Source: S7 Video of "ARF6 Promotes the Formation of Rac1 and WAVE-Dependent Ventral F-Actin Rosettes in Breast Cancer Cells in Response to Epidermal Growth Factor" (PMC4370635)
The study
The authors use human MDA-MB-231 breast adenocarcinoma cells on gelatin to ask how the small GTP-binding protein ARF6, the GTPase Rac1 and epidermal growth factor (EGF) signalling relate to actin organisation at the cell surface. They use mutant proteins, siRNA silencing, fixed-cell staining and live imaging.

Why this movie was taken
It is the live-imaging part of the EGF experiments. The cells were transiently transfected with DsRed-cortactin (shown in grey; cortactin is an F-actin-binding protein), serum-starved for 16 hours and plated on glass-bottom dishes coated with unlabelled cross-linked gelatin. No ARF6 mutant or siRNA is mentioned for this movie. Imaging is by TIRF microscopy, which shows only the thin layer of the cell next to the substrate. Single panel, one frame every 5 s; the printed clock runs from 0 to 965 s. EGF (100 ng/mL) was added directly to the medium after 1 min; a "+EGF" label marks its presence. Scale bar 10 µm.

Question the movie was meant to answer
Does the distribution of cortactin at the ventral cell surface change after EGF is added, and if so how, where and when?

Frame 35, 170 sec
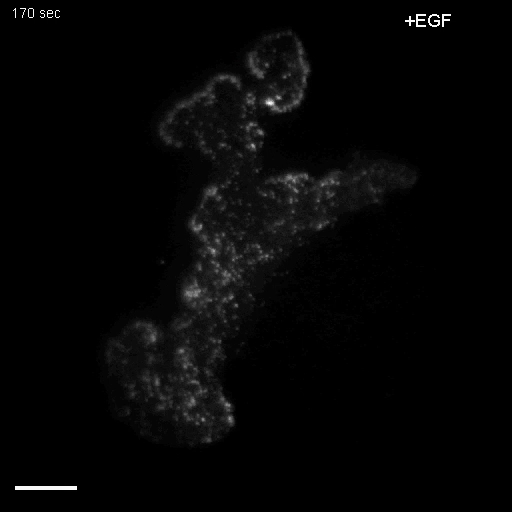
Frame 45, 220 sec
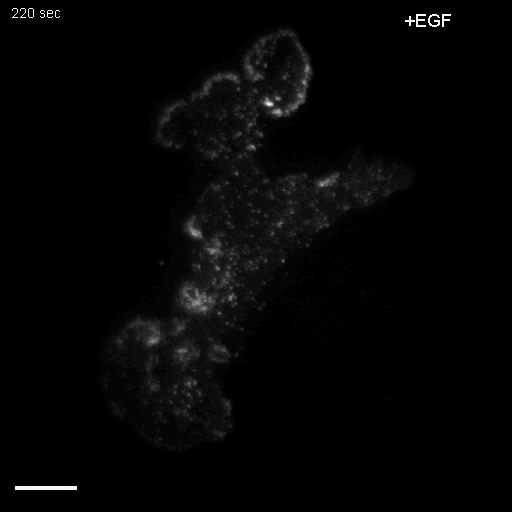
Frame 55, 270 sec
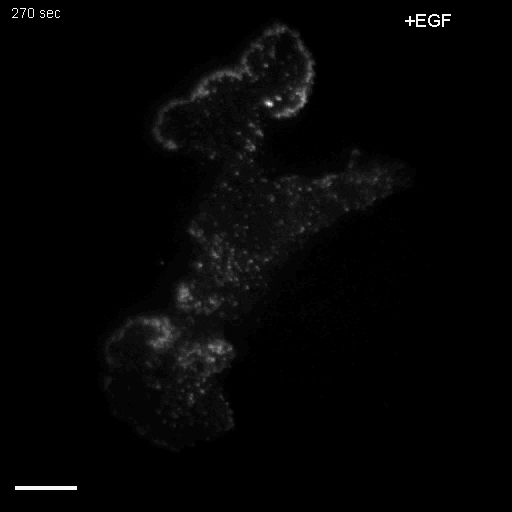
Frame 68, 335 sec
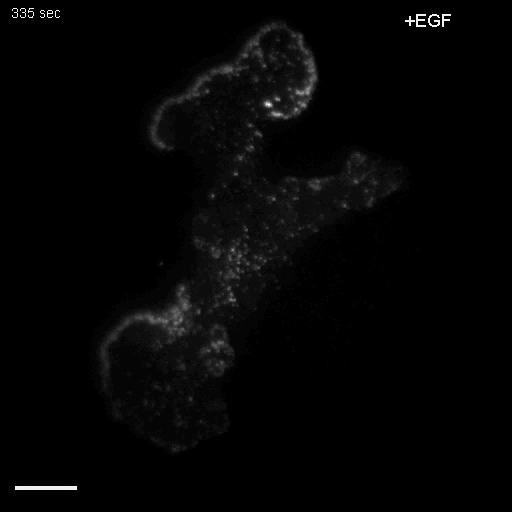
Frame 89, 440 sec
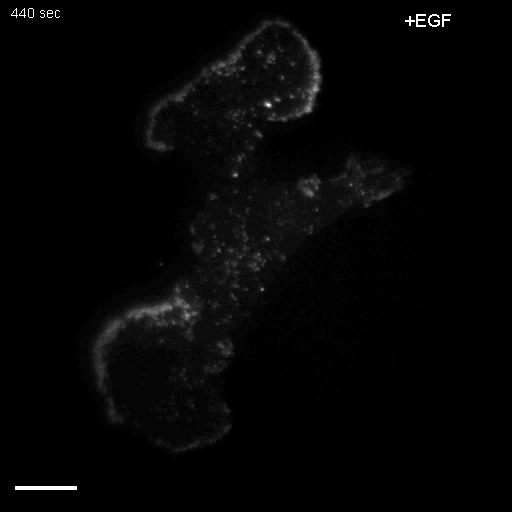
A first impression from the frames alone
One staggered burst of expanding, centre-clearing ventral rosettes, with no large rosette later despite continued EGF. Seen: compact clusters appear one after another at separate sites, open into rings or C shapes, and dissolve by about 545 s. No similarly large one forms afterwards. Known: excitable actin networks make expanding waves with a refractory tail, and EGF receptor signalling adapts. Inference: the cell may pass through a window of excitability, closed by receptor desensitisation or delayed inhibition. The resemblance to ARF6(T157N) rosettes suggests EGF may briefly mimic fast ARF6 cycling.

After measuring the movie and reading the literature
Brief burst of actin rosettes after EGF
In the one cell filmed after a growth factor was added, five short-lived actin patches peaked on the underside within about seven minutes and no equally large one followed, but smaller ones did; the paper already reports such rosettes, and one cell without a control cannot show that a response window closed.

The claim that a response window closes cannot be tested here: there is 1 cell, no vehicle control and no other EGF movie. What can be checked is the sequence in that cell.

The clusters are real. After the +EGF label, cortactin gathers into five compact patches, peaking at the neck flank (200 s), inside the large lamellipodium (250 s), at its right base (295 s), behind its upper arc (415 s) and on the arm (460 s). They reach 3.8-4.5 um. The two profiled, neck and arm, clear modestly at the centre. Stable sharpness argues against late loss of focus, although the cell dims by almost half.

'One burst, none later' is too clean. A C-shape and the lamellipodial patch predate EGF. The arc cluster is mostly older patches reaching the rim, leaving three new large onsets. The arm lights twice, about 60 s apart. No track of at least 3.5 um and ratio 3 starts after 345 s, but at 3.0 um three more do, against seven earlier; one, at 875-930 s, lies near the first neck site. The label change also hides a 24-pixel jump and a change like 75-100 s elsewhere.

Receptor desensitisation is not supported. In the paper, 35% of cells carry rosettes at 10 min, against about 40% at 5 min, and ARF6 and Rac1 activity are higher at 15 min than at 1 min. These are population values, so local inhibition remains possible. Under constant ARF6 drive rosettes are seen through 18 and 27 min.

A simpler reading is brief ventral waves, some absorbed by the edge. In the large lobe the belt returns at the top, where two of the five patches meet the rim, spreads down the left side and later goes out in the same order. S2 Video shows one rosette becoming an edge arc, and the authors call such merging frequent. Against a causal handover, two of the three new patches fade without reaching the arc, and the upper lobes regain their belt by about 165 s with no large rosette there. Cause is untested, and chance is a serious rival (p about 0.03 post hoc).

The rosettes and their link to fast-cycling ARF6 are in the paper; Fig 4C is this movie with the same clusters arrowed. Only the quieter later period is undiscussed. Transient, sometimes once-only ruffles, and refractory explanations for them, are known for dorsal ruffles. The result is modest: mostly reported, with an unproved ending.

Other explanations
1) Chance clustering of a low-rate process, about 25%. For: 1 cell, 3 new large onsets, smaller ones continue after 500 s; unstimulated siNT cells make about 1.7/h, so a 7 min gap is unremarkable. Against: at that rate >=3 in 15 min has P about 0.009, but scoring and conditions differ. 2) Window closed by receptor desensitisation or delayed inhibition (first reader), about 12%. For: fewer and smaller late clusters; EGF-induced dorsal ruffles in Hep3B peak at 5 min and decline with pAKT. Against: 35% of fixed cells have rosettes at 10 min versus about 40% at 5 min (Fig 4B); ARF6-GTP and Rac1-GTP are higher at 15 than at 1 min (Fig 5E); the arm re-lights within about 60 s. These are population values; local inhibition or falling EGFR/PI3K activity is untested. 3) Artefact of focus, bleaching or stage movement, about 5%. For: jump at EGF, dimming, one broad spot value at 150 s. Against: later spot and sharpness stable; clusters evolve smoothly. 4) EGF mimicking fast ARF6 cycling: the authors' own proposal; compatible, not tested by this movie, which has no ARF6 marker or silencing.

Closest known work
PMC4370635 (opened; source) is nearest: same rosettes, same movie. Left as new: only the description of the later quieter period and edge sequence in 1 cell. Outside it: PMC9264614 (opened, passages): EGF-induced circular dorsal ruffles in Hep3B within 1 min, peak 5 min, decrease over the next 25 min; same transience, but dorsal and fixed-time counts. PMC4289068 (opened, passages): dorsal ruffles recur every 5-6 min in constant serum; discusses once-only formation after growth factor against receptor renewal and active-medium ideas, nearly the first reader's proposal; NIH 3T3. PMC5902610 (opened, passages): ruffles described as forming once on stimulation yet often recurrent; RAB35-induced ones precede lamellipodia by about 105 s and can recur at about 20 min; dorsal, fibroblasts. PMC3206032 (abstract only, not opened): adhesive ventral F-actin waves.

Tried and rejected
Counting all local maxima (DoG, ratio >0.8) gave 8-18 per frame throughout with no burst; it counts puncta and edge belt and is not selective for rosettes. A large-component count gave 0-3 per frame in S1 and 2-8 in S7, the latter with no clear peak confined to the burst and dominated by edge belts; neither supports a window. Late defocus: rejected. Centre-clearing as a general property: only 2 of 5 patches profiled. Length of the frame 13-14 gap cannot be proved; a very fast response plus a stage shift would look alike. S8 is 61 frames at 3 s, too short for a window.

